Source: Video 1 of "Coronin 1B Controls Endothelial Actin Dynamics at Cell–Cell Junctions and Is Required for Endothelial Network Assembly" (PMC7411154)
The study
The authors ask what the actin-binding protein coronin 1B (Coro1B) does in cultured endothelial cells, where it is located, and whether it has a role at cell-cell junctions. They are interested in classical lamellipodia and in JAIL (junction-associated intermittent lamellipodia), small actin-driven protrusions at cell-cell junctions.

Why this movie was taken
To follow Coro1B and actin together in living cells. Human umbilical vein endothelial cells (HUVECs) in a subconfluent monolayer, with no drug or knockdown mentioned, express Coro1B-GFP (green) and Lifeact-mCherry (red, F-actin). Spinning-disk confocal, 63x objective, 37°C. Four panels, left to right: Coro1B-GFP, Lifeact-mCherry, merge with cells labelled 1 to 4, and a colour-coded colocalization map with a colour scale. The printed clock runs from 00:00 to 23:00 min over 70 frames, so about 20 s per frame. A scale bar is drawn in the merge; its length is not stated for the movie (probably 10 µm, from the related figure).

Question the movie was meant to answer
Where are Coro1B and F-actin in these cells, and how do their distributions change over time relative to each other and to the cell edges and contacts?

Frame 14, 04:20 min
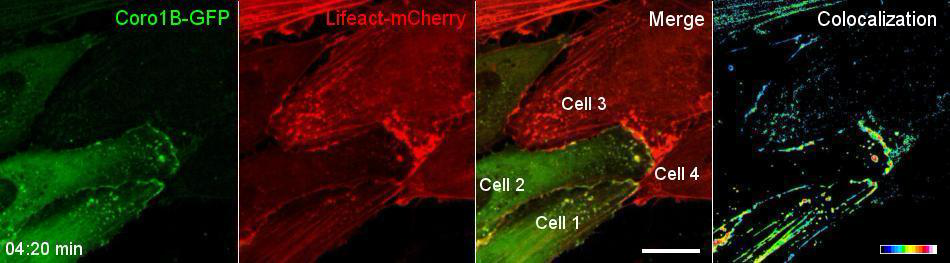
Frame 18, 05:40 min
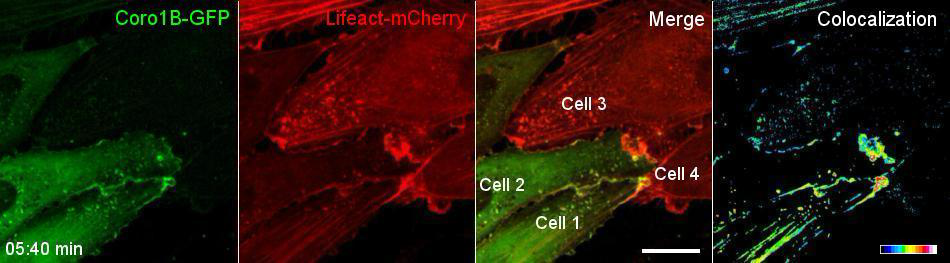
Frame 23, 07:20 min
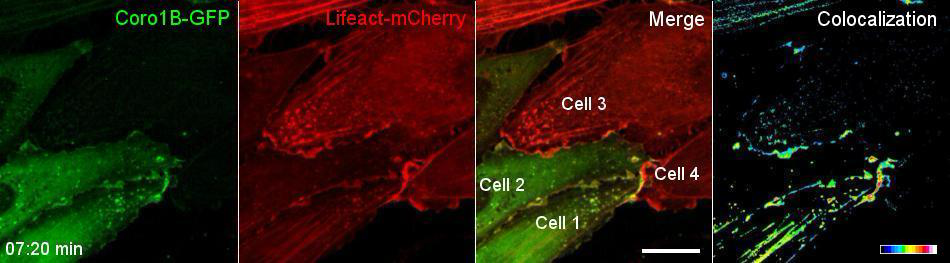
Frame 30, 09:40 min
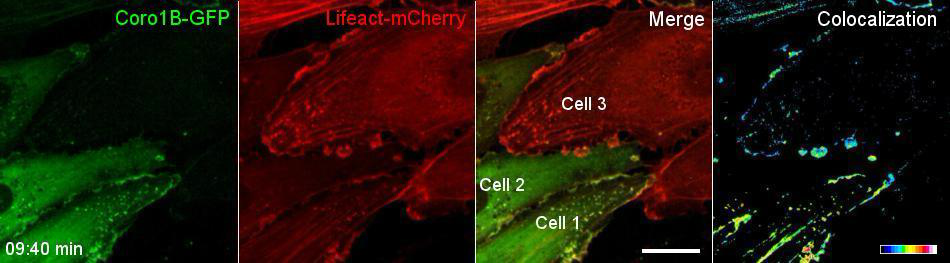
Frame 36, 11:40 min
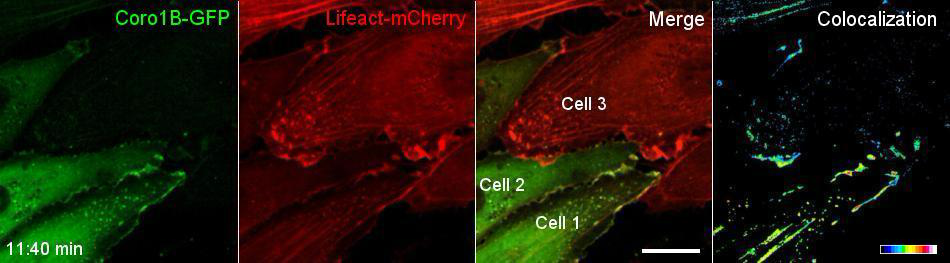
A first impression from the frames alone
One stretch of the cell 1/2 junction repeatedly restarts Coro1B-actin assembly. Seen: Coro1B-actin patches or loops recur on nearly the same stretch of this border at about 03:40, 05:00-05:40, 07:00-07:20, 08:20-09:00 and 13:00-15:00, with smaller ones to about 17:00. The notes treat these as separate cycles and do not say that several share a site. A second stretch nearer the cell bodies also recurs (around 02:00, 07:20, 10:20, 19:40). Established: JAIL are intermittent and are thought to start where VE-cadherin is locally sparse. Inference: this segment may be an excitable hot spot with a recovery time, or a cadherin-poor place that each protrusion fails to repair. The large late network at cell 2's withdrawn tip arises close to the same place, so the old hot spot might also be where the tip stalls.

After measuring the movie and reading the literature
Repeated junction protrusions at one spot, too few to judge
Along one border between two blood-vessel lining cells, small coronin- and actin-rich protrusions came back three times at nearly the same place; this one short border has too few events to tell a preferred spot from coincidence, and repeated protrusion at one site is already published.

The missing test first: no VE-cadherin or signalling reporter was imaged on this border, so cause cannot be tested, and the clustering tests that can be run have little power.

Endothelial cells repair and move their contacts with JAIL, small actin protrusions that push over the neighbour for a minute or two. The first reader proposed that one stretch of the cell 1/2 border restarts such protrusions repeatedly, as an excitable or cadherin-poor hot spot.

The protrusions are seen. A border traced through every frame and straightened shows compact bursts in which Coro1B and actin rise together. Three strong ones, at frames 17-23, 26-29 and 40-48, share a stretch 1-2 µm wide; some are loops over cell 2's territory. The place falls to near baseline before the third, so a permanent overlap does not make them. They are 3 of 10 actin events; in Coro1B the site holds 3 of 12 detections, two of them parts of the last burst, with the middle burst missed. The reader's list needs correcting: 03:40 is 2-5 µm nearer the tip, and 07:00 is the end of the 05:00 burst.

Is that more than coincidence? Two randomisation tests find no excess in either channel (p 0.24-0.98). But for three events planted at one site these tests succeed only 18-39% of the time. One later check leans towards clustering: the actin triple is tighter than expected (p 0.034, uncorrected), while the Coro1B triple is not (p 0.73-0.82). Some triple within 4.5 px is expected by chance in 39-56% of borders with 10-12 events. The green same-site correlation reflects steady brightness, not bursts. The main site shows no period. Its signal follows cell 1's free lower edge modestly (r about 0.4), so cell-wide drive remains possible. Video 2, one border and 17 bursts, shows no same-site recurrence and no significant VE-cadherin dip before bursts, with a crude detector and borderline power.

The late network overlaps the main site, but cells 1, 2 and 3 meet there by then; any link is inference.

Figure 2A already shows two of the three bursts at nearly the same place, uncommented. Supplementary Figures 1 and 2 and Figure 5 add nothing on recurrence. Repeated protrusion at one junctional site is reported in zebrafish (PMC6119192), and JAIL are called iterative while local VE-cadherin is low (PMC5738342).

My conclusion: ordinary JAIL with chance or mildly biased co-location (about 60%); a true hot spot on this border is untested rather than refuted.

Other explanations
1. A locally cadherin-poor stretch that keeps making JAIL until repaired; about 25%. For: published iterative-JAIL model and the authors' example of local VE-cadherin reduction. Against or untested: no VE-cadherin label here; in Video 2 VE-cadherin before 17 bursts was only slightly low (0.94-0.96 of the line mean at -2 to -1 frames, p 0.17-0.24).
2. Excitable hot spot with a recovery time; about 10%. For: quiet minutes between bursts; second site has an ACF peak at 3.7-4 min (p 0.002-0.005). Against: two intervals only at the main site and no ACF peak there (p 0.86-0.96); second site's spectral test fails (p 0.13-0.28); several traces were tried.
3. Fixed overlap or bright background; about 5% as the source of bursts. Against: return to near baseline. It does explain the green same-site correlation.
4. Drift, focus or frame artefact: unlikely; local loops in both channels; frame 66 dims globally, outside the window.
5. Cell-wide activity: main-site signal correlates modestly with cell 1's lower free edge (r 0.37 green, 0.41 red), not with cell 3 or the upper cell (-0.20 to -0.07); p not computed, so shared drive within cell 1 stays open. A synchronous 4 min pulse of the whole border is not established (p 0.19-0.49; period p 0.04-0.14).

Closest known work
PMC6119192 (passages opened): zebrafish endothelial junction-based lamellipodia; kymographs show 'at the same junctional site, protrusions were generated repeatedly within regular intervals', median duration 6 min. Same: repeated actin protrusion at one site. Differs: in vivo, JBL rather than JAIL, no Coro1B; it says HUVEC JAIL form at similar intervals.
PMC5738342 (passages opened): JAIL formation 'is an iterative process as long as the local VE-cadherin concentrations are below a threshold level'. Same: the failed-repair idea. Differs: a model statement, no single-site Coro1B kymograph in the passages read.
PMC7815704 (passages opened): review; JAIL are 1-5 µm, local, self-regulated.
PMC4320108 (passages opened): local lamellipodia per perimeter and time; no same-site analysis in the passages read.
PMC7411154: the source.
Left as new: only that Coro1B marks three such bursts at one HUVEC site, two of which the source figure already shows.

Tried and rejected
Per-column z-scoring for detection penalises an active site, so absolute and gradient-normalised thresholds were added. The planted control in a check put half of all events at one place, a far stronger hot spot than the claim; the power run replaces it and shows the null results are weak. Green same-site correlation (p 0.007) failed in red and vanished without constant brightness. Median-subtracted versions turn negative, partly from subtracting a short series' own baseline, so are not read as avoidance. Whole-border 4 min synchrony rejected. The edge comparison that stopped on an error in a check was rerun. Texture drift for cells 2 and 3 disagreed between channels and was not used. The late network was judged by eye and in the kymograph only.

